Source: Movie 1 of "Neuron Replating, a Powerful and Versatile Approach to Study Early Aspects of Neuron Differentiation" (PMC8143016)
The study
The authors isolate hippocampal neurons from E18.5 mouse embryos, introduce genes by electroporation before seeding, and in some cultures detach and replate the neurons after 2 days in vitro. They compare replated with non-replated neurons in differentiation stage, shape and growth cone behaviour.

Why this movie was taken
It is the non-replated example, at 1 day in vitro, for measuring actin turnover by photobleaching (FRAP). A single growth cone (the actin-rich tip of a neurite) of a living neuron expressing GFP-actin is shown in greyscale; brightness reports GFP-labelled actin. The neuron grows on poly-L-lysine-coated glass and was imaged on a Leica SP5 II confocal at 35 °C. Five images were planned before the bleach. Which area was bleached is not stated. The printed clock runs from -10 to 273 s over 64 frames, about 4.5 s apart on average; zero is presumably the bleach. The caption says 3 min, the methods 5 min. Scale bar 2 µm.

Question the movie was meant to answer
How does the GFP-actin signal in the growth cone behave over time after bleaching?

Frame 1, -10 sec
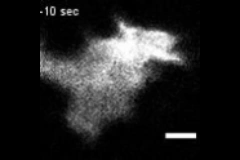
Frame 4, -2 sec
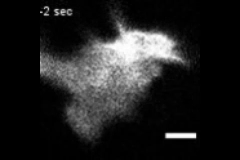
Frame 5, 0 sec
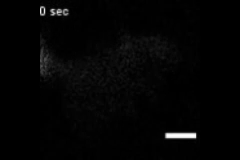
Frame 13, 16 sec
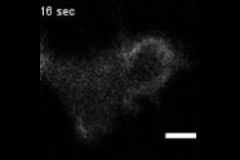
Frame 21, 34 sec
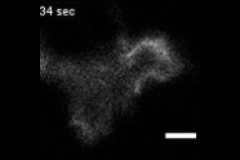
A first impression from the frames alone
A region at least partly inside the brightest pre-bleach actin becomes the dimmest and slowest part of the lobe to recover. Seen: by 6 to 10 s, during diffuse entry and before the rim is clear, this patch is already darker than its surroundings. It stays dark to about 40 s while the rim fills. Before the bleach, part of the same place lay in or next to the most GFP-actin-rich lobe. Inference: low early signal suggests little volume open to monomer, while high pre-bleach signal suggests many filaments. Together these suggest a patch with a high filament-to-monomer ratio and slow exchange, or a mesh so dense that it excludes cytoplasm. If so, dense growth-cone actin would include a slowly exchanging core inside a fast rim, which a whole-cone FRAP curve would hide. The alternative is that the lobe changed shape during the bleach, leaving a thin region there.

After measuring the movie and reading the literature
Dark hole beside brightest actin, soon filled in
In one of two bleached growth cones, a dark patch of about 2-3 square micrometres appeared just under the brightest actin and stayed the slowest place to regain signal for about 26 seconds, but it filled by about 40 seconds as bright edges closed in, so a lasting core of slow actin is not shown.

The decisive tests, a volume marker, a z-stack and separate bleaching of patch and rim, cannot be run on this movie. What follows is one cone, and the one comparable cone (Movie 2) does not show the same hole.

The dark patch itself is real. In 19 of 20 frames just after the bleach it is clearly dimmer than the bands on either side. It covers 2-3 square micrometres early and 0.4 by 38 s. At 6-10 s it has regained 7-8% of its earlier signal, against 12-21% in the palm and 14-17% in an unsaturated lobe region. It recovers about half as much as places equally bright before the bleach, whatever small shift is allowed, and is the deepest of 169 places when distance from the edge is also matched. So simple edge-first recovery is not enough; little soluble signal reached this patch.

The link to the brightest actin is weak. Unaligned, the patch lies on the mid-grey veil, with no pixel in the brightest class. Aligning the changed outline puts 8-26% of it on the brightest actin. The brightest actin itself gives the highest raw signal just after the bleach.

"Slowest" holds only early. The patch is lowest of 11 regions from 2 to 26 s, but tenth by 40 s and highest by 50 s. It fills as the lower band and cell edge move inward at about 4 micrometres per minute. That is largely moving material, so fixed-place recovery neither shows nor excludes slow exchange.

My reading, about 55% likely, is that the lobe reshaped during the bleach, with the upper margin lost and the lower right margin advanced by 0.5-0.9 micrometre on the four lines where it could be measured. Fresh actin then brightened both edges, leaving between them an older veil with bleached filaments and little cytoplasm, which closed as the lobe contracted. New assembly, bleached filaments and thinness are inferred. Against it, the patch is already dim at 0-2 s. A filament-rich, monomer-poor patch (about 20%) or an excluded or out-of-plane region (about 18%) remain open.

The paper pictures the hole in Figure 4A at 10 and 30 s and plots only cone averages. Figures 3 and 6 do not show FRAP. The nearest paper I opened describes front-first recovery over a monomer-only interior in melanoma lamellipodia; growth-cone work shows why thickness must be measured. I score this as a new case of a known kind.

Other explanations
1. Filament-rich, monomer-poor patch with slow exchange (first reader), about 20%. For: about half the recovery of equally bright pixels under all seven shifts; lowest of 11 discs from 2 to 26 s; not explained by edge distance. Against: most of it is off the densest actin; overtakes by 40 s; absent in the other bleached cone. Because moving material fills it, slow exchange is neither shown nor strictly excluded.
2. Space filled by something else, or out of the confocal plane (organelle, lifted or folded region), about 18%. For: dim from 0 s. Against: no dark object there before the bleach. Not testable without a marker or z-stack.
3. Uneven bleaching or distance from the neurite, about 5%. Against: Figure 4A's circle covers nearly the whole cone; the palm disc at (118,70), nearer the panel centre, has 0.136 vs 0.075 at 6 s; the farther lobe tip is brighter. The bleach profile itself is not published.
4. Noise or compression, about 2%. Against: 19 of 20 frames.

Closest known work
Nearest: PMC2652108 (opened), EGFP-actin FRAP in B16-F1 lamellipodia. Same: F-actin recovers from the front while the rest of the bleached zone holds only monomer. Differs: not a neuron; no enclosed hole. Left as new: one example in a hippocampal growth cone, with a signal deficit beyond edge distance.
PMC3281045 (opened), Aplysia growth cones: G-actin is uneven and most stain variation follows path length, so a dextran volume marker was needed. Differs: fixed stain, no FRAP hole. It also cites veil actin half-life of 1-3 min.
PMC3895011 (opened): leading-edge GFP-actin FRAP in cancer cells, box averages.
PMC8234816 (opened): no FRAP match.
PMC2855347 (search abstract only): model of fast actin transport to the leading edge.

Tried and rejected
Noise: rejected (19 of 20 frames). Uneven bleaching and neurite distance: disfavoured by disc comparison and Figure 4A's circle. Edge distance alone: rejected by the matched-disc test. 'Brightest before = dimmest after': raw signals correlate positively (rho 0.44-0.65 over the cell). Recovered fraction falls with pre-bleach brightness (rho -0.17 to -0.49 over the cell); this favours the first reader's general idea, but the ratio shares its denominator and is biased by saturation and motion, so I give it little weight. Outline alignment cannot tell moved material from new protrusion. Interior-only correlation hit its search limit and was discarded. My first edge measure used a reference that included the dim core and could exaggerate the advance; repeated with an outer-peak reference. Tracked minima after frame 24 were not used because the window may leave the cell.

